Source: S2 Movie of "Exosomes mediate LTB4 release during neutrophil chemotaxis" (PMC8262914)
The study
Neutrophils moving towards a primary chemoattractant, such as the formyl peptide fMLP, secrete a second attractant, the lipid leukotriene B4 (LTB4). The authors ask how LTB4 is made, transported and released, using human blood neutrophils and PLB-985 cells, a human blood-forming cell line that can be differentiated into neutrophil-like cells.

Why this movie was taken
It follows an LTB4-synthesizing enzyme, 5-lipoxygenase (5-LO), in a live cell. Differentiated PLB-985 cells stably expressing 5-LO tagged with mCherry were plated on fibronectin-coated coverslips and stimulated uniformly (no gradient) with 10 nM fMLP. Single panel, shown in greyscale; bright signal is mCherry-5LO. There is no separate marker for the nucleus, membrane or vesicles. Images were taken every 30 s for 5 min; the printed clock runs from 00:00 to 05:00 min. No scale bar is visible in the frames supplied. The exact moment of fMLP addition relative to 00:00 is not stated. A companion movie shows unstimulated cells.

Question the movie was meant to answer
Does the distribution of 5-LO within the cell change after uniform fMLP stimulation, and if so, how and when?

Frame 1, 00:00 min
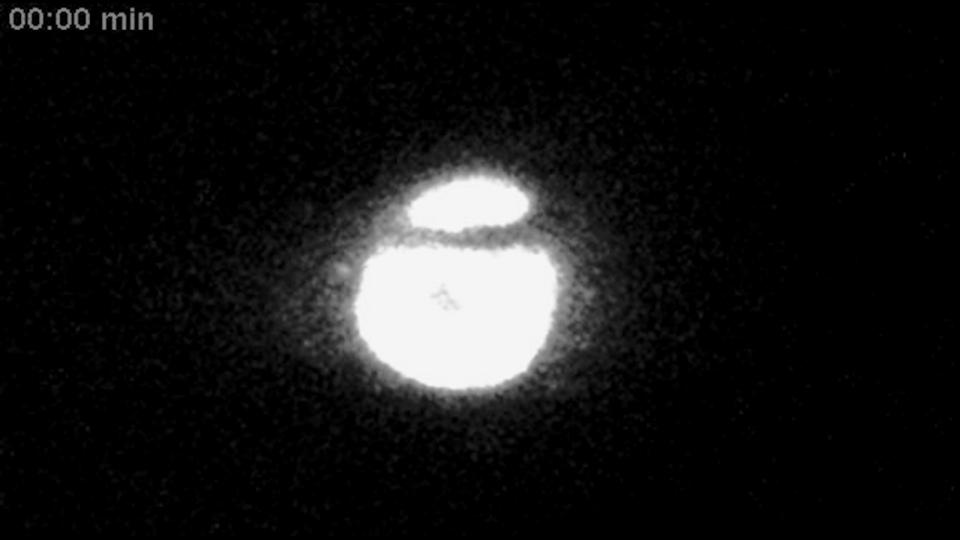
A neutrophil-like cell carries its LTB4-making machinery around and within its nucleus. From other work, 5-LO is a soluble enzyme that shuttles between cytosol and nucleoplasm. When fMLP binds its G-protein-coupled receptor, calcium rises and kinases become active; cPLA2 then frees arachidonic acid from membrane, and 5-LO docks on the nuclear envelope, where FLAP presents that substrate. 5-LO makes LTA4, which LTA4 hydrolase converts to LTB4, the signal that recruits more neutrophils. Uniform fMLP gives the cell no direction, so the experiment asks whether receptor activation alone moves the enzyme, perhaps to the envelope or onto vesicles.

At this point mCherry-5LO is concentrated in two smooth, closely apposed bodies, one large and one small, within a much dimmer surround. These are probably two lobes of one segmented nucleus holding a soluble nucleoplasmic pool, with cytosol making up the faint halo. Without a nuclear or membrane marker, two neighbouring cells cannot be excluded. The enzyme shows no rim, and only one faint spot lies beside the large lobe, so vesicle-like structures are scarce. The lobes are saturated, however, so a rim or internal pattern could be hidden. This looks like a resting-type distribution, although fMLP may already be present.

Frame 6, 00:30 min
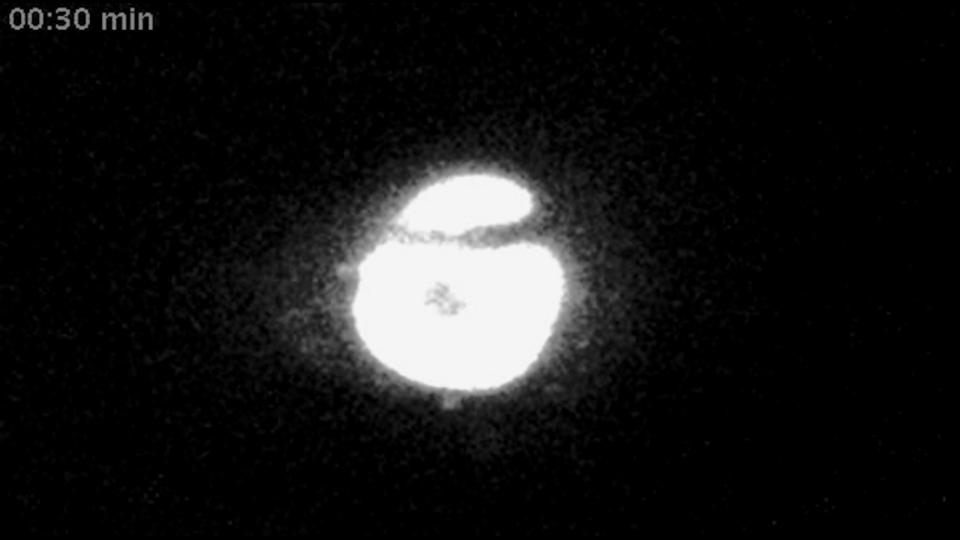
The enzyme pool stays overwhelmingly in the presumed nuclear lobes, but small foci now sit at their edge. A dim mCherry-5LO knob has appeared on the far side of the large lobe, opposite the small one, and the faint spot noted earlier keeps its position while the lobe's shoulder now reaches it. These foci could be enzyme gathering locally on the nuclear envelope, small outpocketings of it, or vesicles lying against it. One frame cannot separate these, or exclude a structure drifting into focus.

The lobes also change shape slightly: the small one extends toward one end, narrowing the cleft there, and the large one broadens on the opposite side. Probably cytoskeletal forces are deforming a soft nucleus as the cell responds, though a focus shift could contribute. The less bright patch inside the large lobe is clearer, perhaps a nucleolus or other region holding less 5-LO. No continuous rim is visible, but saturation would still hide one.

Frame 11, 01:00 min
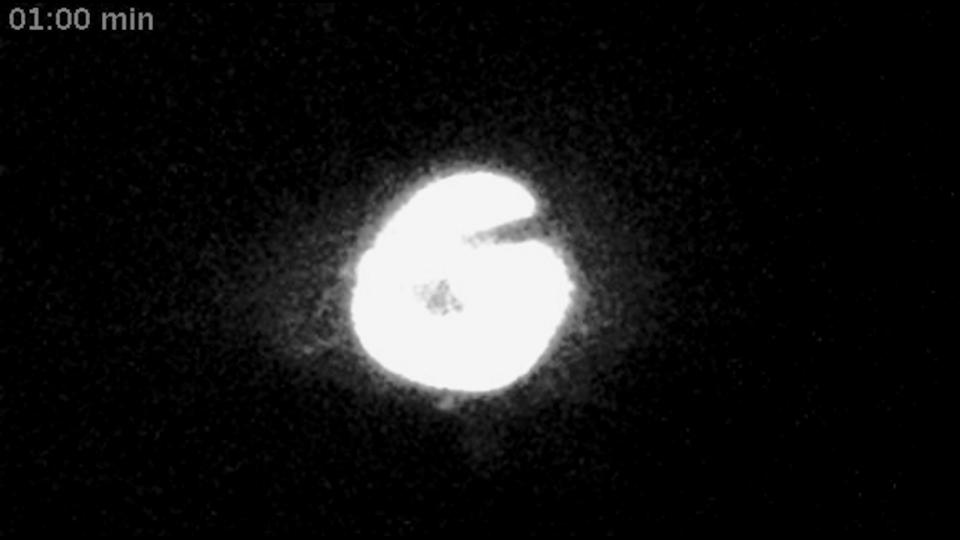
The nucleus is being reshaped while 5-LO stays inside it. The two lobes now join at one end, so mCherry-5LO fills a single folded body with a wedge-shaped cleft open only on the other side. This favours one lobed nucleus over two neighbouring cells. The lobes probably bend or rotate about a connecting bridge that has come into the focal plane, pushed by the actomyosin cortex. Nuclei in the unstimulated companion movie also change shape, so the reshaping alone does not report fMLP. A small focus change, or saturation hiding a narrow gap, could also make the lobes look fused, so true merging of lobes need not be invoked.

The knob on the far side of the large lobe persists in place at the same brightness, which argues against a passing speck. The spot on the flank is no longer distinct, and faint flecks lie in the cytosol nearby, barely above noise. The less bright nuclear patch keeps its place, as a nucleolus would. There is still no convincing sign that 5-LO has moved to the envelope or onto vesicles.

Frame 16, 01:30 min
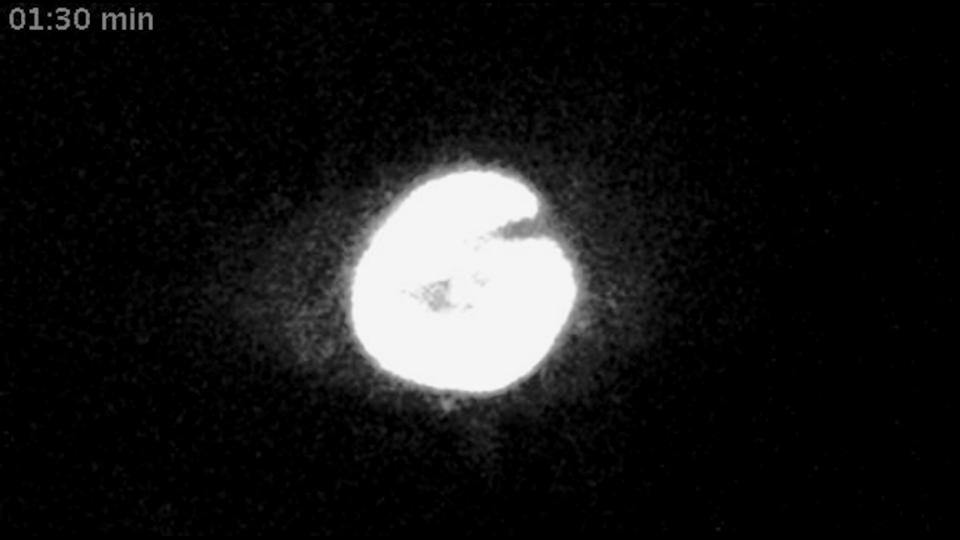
The nucleus rounds up into a more compact outline, and the 5-LO inside it shows the first hint of new unevenness. The shallow notch where the lobes met on the closed side has smoothed out, and the cleft is shorter, its inner end now broken into faint flecks. The lobes are probably pressing together or sliding over one another, which supports the reading of one folded nucleus.

Inside, the less bright patch keeps about the same size, but small new dim specks appear between it and the cleft. This could be 5-LO beginning to leave the interior for the envelope, as docking would require, but a fold seen through the nucleus, slight bleaching or a focus shift would look the same. Because the surrounding signal is saturated, a small drop shows only where 5-LO was already lowest. The outer edge gains no distinct rim. The knob outside the large lobe stays put, suggesting a structure tethered near the nucleus rather than a freely moving vesicle.

The dim cytosol can be followed farther out from the nucleus, so the area occupied by the cell's signal is about a tenth larger than at 00:00. The cell is probably beginning to spread on fibronectin.

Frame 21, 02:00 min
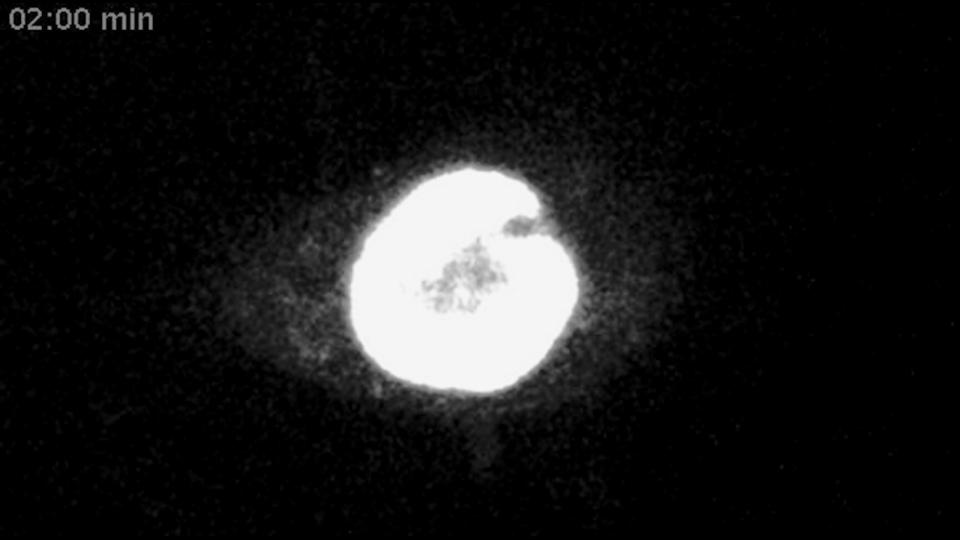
The nuclear 5-LO pool is now clearly uneven: the enzyme signal is falling in the nuclear interior while the periphery stays saturated. The dim patch has grown more than threefold in 30 s into an irregular, mottled area reaching toward the cleft, yet the nuclear outline barely changes. That is what would be expected if nucleoplasmic 5-LO were moving to the envelope, as calcium-driven docking predicts, but no rim can be resolved. Export, bleaching revealed first where signal was lowest, or a deepening fold could also contribute. So could a focus change or flattening of the nucleus, because the nuclear edge has been growing sharper since 00:00. A nucleolus alone no longer explains a patch this large.

The lobe tips close further, leaving a small pocket of lower signal at the cleft, consistent with continued folding of one nucleus.

The knob outside the large lobe is no longer distinct, which weakens my idea of a stably tethered structure. Two small mCherry-5LO foci now rise above the noise close to the nucleus, one on the taper side near the small lobe and one across from it. They could be 5-LO on vesicles or membrane folds, and one frame cannot separate these.

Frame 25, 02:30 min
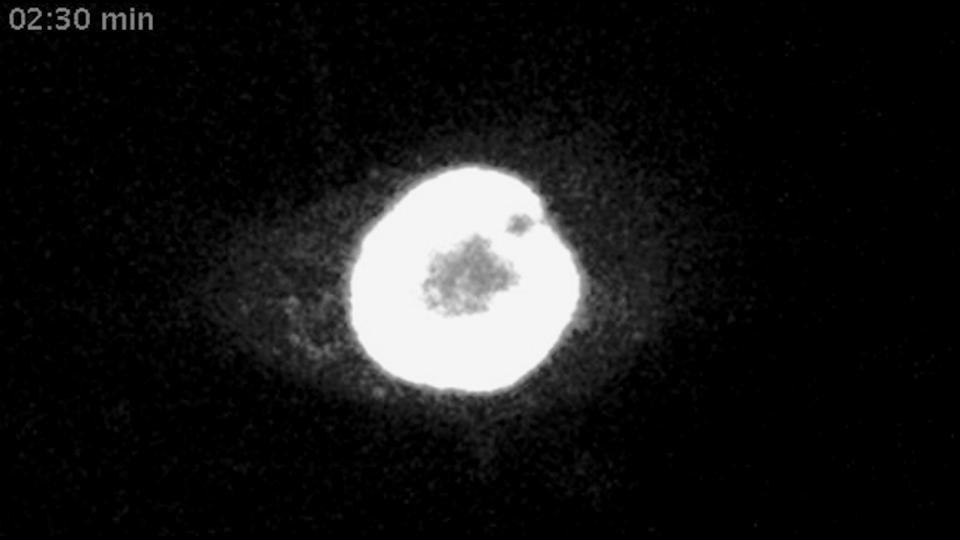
5-LO keeps thinning out in the nuclear interior while the periphery stays full. The scattered dim patches have joined into one broader, darker area, over half as large again as 30 s before, and the nuclear edge has not drawn inward. Continued growth and darkening at the same site make a passing fluctuation unlikely and fit nucleoplasmic enzyme redistributing toward the envelope, where FLAP resides. Saturation still hides whether the periphery is gaining 5-LO, so export or bleaching remains possible, and the nuclear edge is still sharpening, so flattening or focus may help expose the interior.

The lobe tips now meet across the mouth of the cleft, enclosing a small pocket and giving a rounder outline. This pocket, probably trapped cytosol blurred by light from the lobes, is about as dim as the interior patch, so a deepening fold or central hollow in the nucleus could also explain that patch.

The two small foci beside the nucleus, one on each side, recur in place. Persistence over 30 s makes them real structures, and the tapered cytosol between nucleus and tip looks granular. Nothing yet shows that they are vesicles or came from the nucleus. The dim cytosol again reaches farther out, mainly on the side opposite the taper, as the cell spreads.

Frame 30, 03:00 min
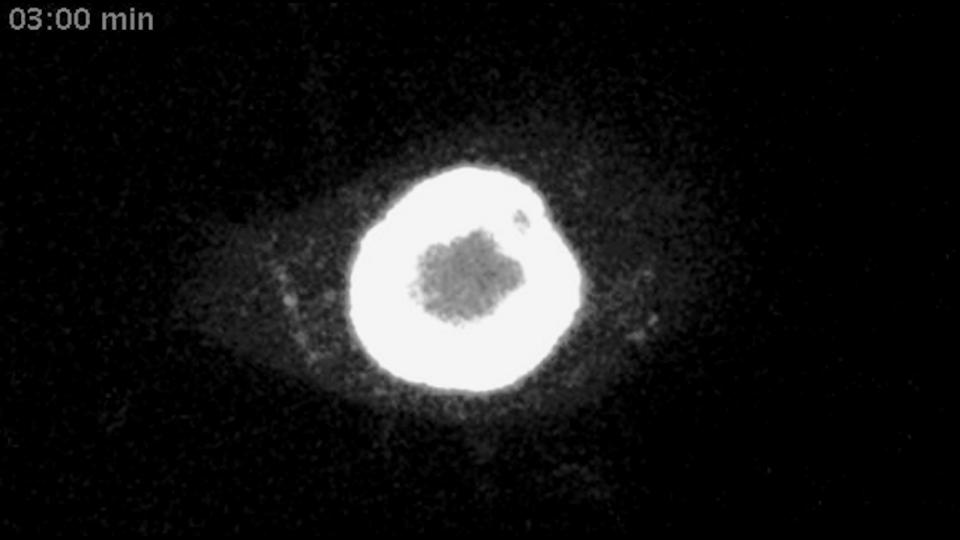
The 5-LO pool now looks hollow: a continuous, nearly even low-signal interior surrounded by a thick saturated band. The interior patch has spread outward by about two-fifths and lost most of its mottling, while the nuclear outline holds. Meanwhile the small pocket at the old cleft shrinks and brightens, probably as the lobes press together. Opposite changes in neighbouring regions argue against bleaching or uniform dimming as the whole cause, and favour nucleoplasmic enzyme moving to the envelope. A central hollow in the folded nucleus remains possible. The nuclear edge is now about twice as sharp as at 00:00, so flattening or a focus change could also have uncovered the hollow, and saturation makes the band look thicker than any membrane-bound layer.

In the cytosol, more mCherry-5LO foci now stand above the noise on both sides of the nucleus. Several form a loose line across the tapered side, where the cytosol was granular before. On the opposite side, the focus seen there earlier keeps its place and brightens, with others near it. These could be 5-LO on vesicles, perhaps budded from the envelope, but no budding is visible, and membrane folds could look similar. The cell keeps spreading, chiefly on the side away from the taper, whose tip hardly advances.

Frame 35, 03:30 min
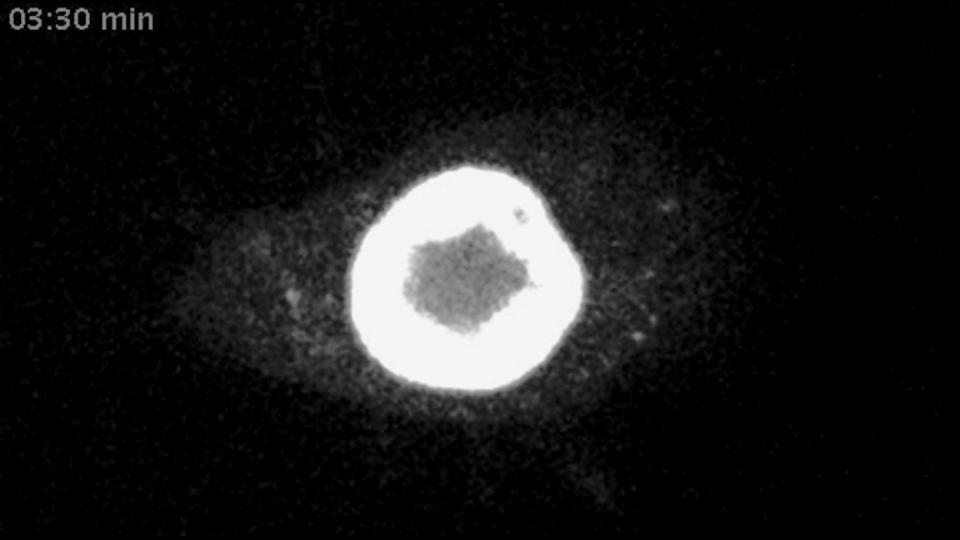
5-LO continues to drain from the nuclear interior: the low-signal area expands by about a quarter and its border turns sharper and more angular, while the outer nuclear edge stays put. The centre itself dims only slightly now. A steeper boundary fits enzyme becoming confined towards the envelope. Yet the corners could equally follow folds or lobes around a central hollow, and saturation still conceals any peripheral gain. The old cleft pocket shrinks again and a shallow shoulder on the nuclear outline smooths away, so the nucleus is probably still rounding up.

In the cytosol, the brightest mCherry-5LO focus on the tapered side persists near its earlier place. The loose line around it has broken into hazier clusters, which argues against one stable membrane fold. On the opposite side, three foci recur almost exactly in place, one of them brighter, and another is now distinct farther out. Small 5-LO-bearing vesicles held in place for tens of seconds would fit, with others entering the focal plane, but 30 s sampling cannot show that they came from the envelope.

The cell spreads on both sides of the nucleus: the taper lengthens and the broad side opposite it reaches farther.

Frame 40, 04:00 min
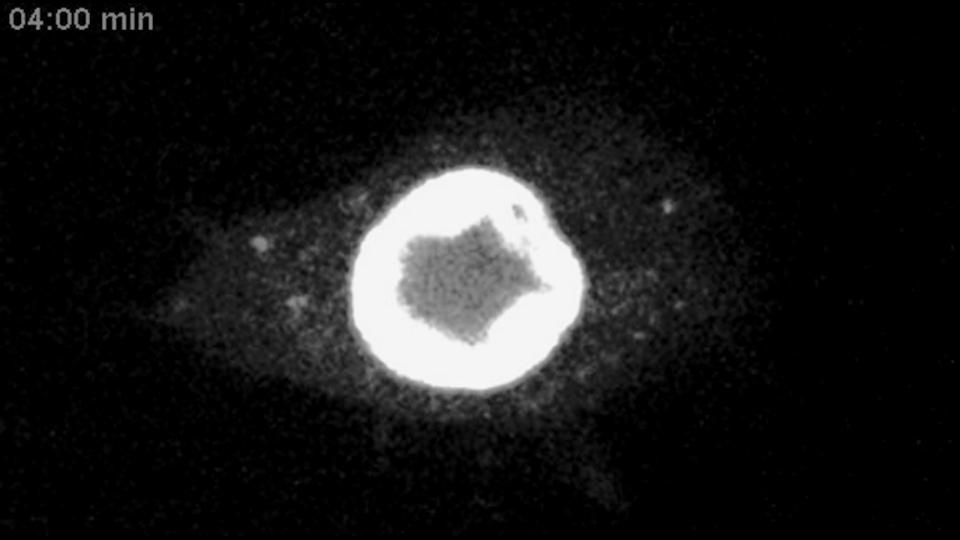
The low-signal nuclear interior widens by more than a quarter, with no slowing, while the outer nuclear edge holds. Its centre, however, darkens only a little, as it has since 03:00. Loss of 5-LO signal is therefore spreading outward from an interior that is already largely depleted. Enzyme settling at the envelope still fits, although saturation hides any gain there. The interior now extends a sharp corner toward the nuclear edge on the old-cleft side. The cleft pocket, which had been shrinking, lengthens again, with faint dim specks between it and the hollow. This weakens my 03:00 argument from opposite changes: bleaching or export regains weight, and the alignment suggests a fold between lobes shapes part of the hollow.

In the tapered cytosol, a compact mCherry-5LO focus now stands where there was only haze, farther out than the earlier bright focus, which is more diffuse. Across the nucleus, the outlying focus persists and brightens while one nearer the nucleus fades. These independent changes suit separate vesicles moving or changing focus better than one membrane fold, but their origin remains unseen. The taper also reaches farther out, probably as the cell extends or spreads.

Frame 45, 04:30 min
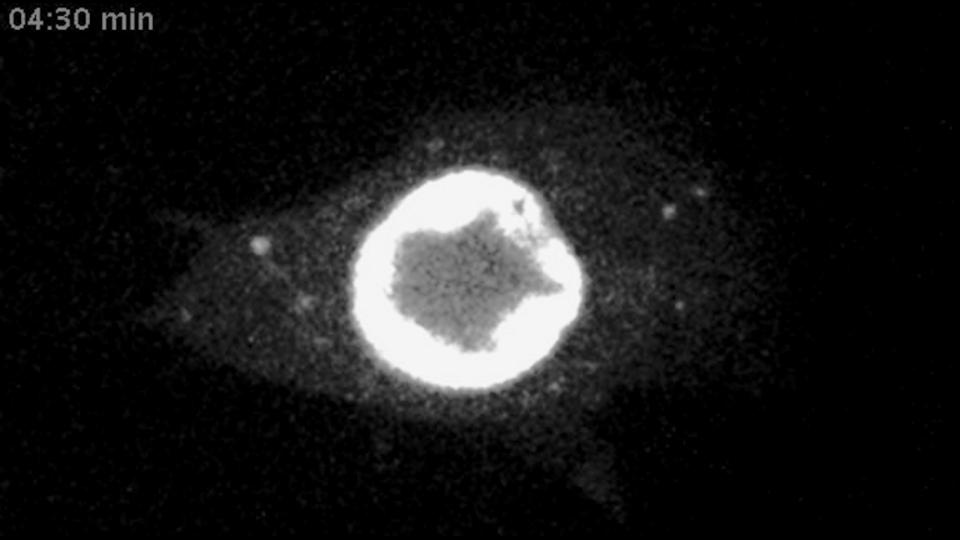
The bright 5-LO layer at the nuclear periphery is now thinning fast: the low-signal interior widens by almost a third, its largest gain so far, while its centre hardly darkens. The specks along the old cleft have joined into a mottled strip that merges with the main low-signal area, so the saturated layer first opens there, and the sharp corner nearly reaches the nuclear edge. This strengthens the idea that a fold between lobes helps shape the hollow, perhaps with two envelope-lined lobe surfaces meeting there. Redistribution to the envelope still fits the overall trend. Yet the saturated layer is also starting to draw in slightly at its outer face, which bleaching, export or a focus change would explain better than docking.

In the tapered cytosol, the outer mCherry-5LO focus stays almost in place and brightens, and the inner one is still faint. Across the nucleus, one focus also persists, with a dimmer neighbour now visible farther out. Such persistence suits vesicles that are tethered or slow; their origin is still unseen. The cell keeps spreading on the side opposite the taper, the tip of the taper ends in thin projections, and a thin extension persists on the nucleus's far flank.

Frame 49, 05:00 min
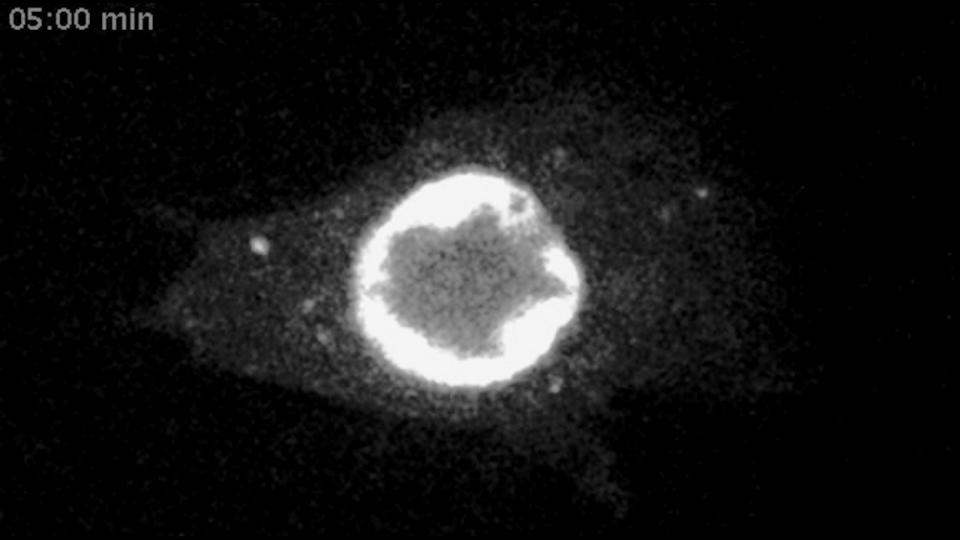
The remaining bright 5-LO layer narrows from both faces while the nuclear centre has almost stopped dimming. The low-signal area widens by another quarter and sends a new corner almost to the edge facing the tapered cytosol. At the same time the layer's outer face dims and the nuclear edge grows less sharp, though the outline shrinks only slightly. Enzyme moving to the envelope would thin the inner face but should not dim the outer one. Late bleaching, export or focus drift therefore probably adds to any redistribution. Along the old cleft, the mottled strip evens out and the layer falls below saturation, so it is not a uniform envelope coat; local folds probably contribute.

The outer mCherry-5LO focus in the tapered cytosol holds its place for a third frame and brightens again. Two small foci now stand near where the inner one was, and another brightens beside the nucleus. On the opposite side, the nearer focus fades while its farther neighbour persists, so not all are stable. Over five minutes, 5-LO goes from filling the nucleus to a peripheral distribution with sparse cytosolic foci, probably vesicles; their nuclear origin remains unproven. The cell's visible area has grown by about 60%, and its summed cytosolic signal has more than doubled. Bleaching alone would not do this, but export or a flatter cell lying in focus could.

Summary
Neutrophils amplify an fMLP signal by making LTB4. From other work, receptor-driven calcium activates cPLA2, and FLAP at the nuclear envelope passes arachidonic acid to 5-LO (PMC12922757). Here, mCherry-5LO starts in two bright bodies, probably lobes of one nucleus (00:00). They join at one end by 01:00 and fold into a rounder body by 02:30. 5-LO signal falls in the nuclear interior, hinted at 01:30 and clear from 02:00. The centre dims fast until 03:00 and then nearly levels off, whereas the low-signal area widens in every interval after 01:30, most in the last two, leaving an uneven, interrupted peripheral layer at 05:00. Redistribution to the envelope is the best reading of the early loss, but saturation hides any peripheral gain. Folding, flattening or focus could contribute, because the nuclear edge sharpens until 03:00; late thinning from both faces points to added bleaching, export or focus drift. Discrete cytosolic foci, probably vesicles, appear from 02:00, become more numerous from 03:00, and some persist for a minute or more. Throughout, the cell spreads and tapers, its visible area growing by about 60%.

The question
Yes: 5-LO distribution changes during fMLP exposure, but the movie answers only partly. At 00:00 the enzyme fills the nucleus. Interior loss is hinted at 01:30, obvious by 02:30, and leaves a peripheral distribution at 04:00–05:00. Sparse cytosolic foci are above noise from 02:00 and clearest at 04:00–05:00. "How" is less secure: saturation, no nuclear, envelope or vesicle marker, and unseen budding mean that envelope docking and nuclear-derived vesicles are inferences. "When" holds only on the movie clock, because the moment of fMLP addition is unstated. In the unstimulated companion, nuclei reshape, with clefts and small dark spots, but remain filled with 5-LO without a widening central hollow over a similar time. That supports an fMLP effect, although one stimulated cell and different imaging conditions cannot prove it.

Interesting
1. Lobe joining (by 01:00) precedes clear interior loss (02:00). Folding might change envelope tension or curvature, which in other cells recruits cPLA2 to the inner nuclear membrane (PMC12916771, PMC12922757). The order is fairly sure, the link speculative, and unstimulated nuclei reshape without hollowing. Test with a lamin or envelope marker, z-stacks, and myosin inhibition or osmotic swelling.

2. The retained 5-LO layer is angular and falls below saturation along the old cleft (04:30–05:00). Folds, chromatin or uneven FLAP could pattern it. The unevenness is clear, though saturation affects its apparent thickness; its cause is uncertain. Test with unsaturated 3D imaging alongside DNA and FLAP labels, and with FLAP inhibition.

3. An outer focus in the tapered cytosol stays nearly still and brightens from 04:00 to 05:00, while others come and go. If the taper is a rear, a tethered vesicle there could be a site of LTB4 release; 5-LO-bearing exosomes leave the trailing edge of activated neutrophils (PMC4711796). Persistence is clear; cell polarity and vesicle identity are guesses. Test with faster imaging, CD63, FLAP and envelope co-labelling, a polarity marker, and microtubule disruption.

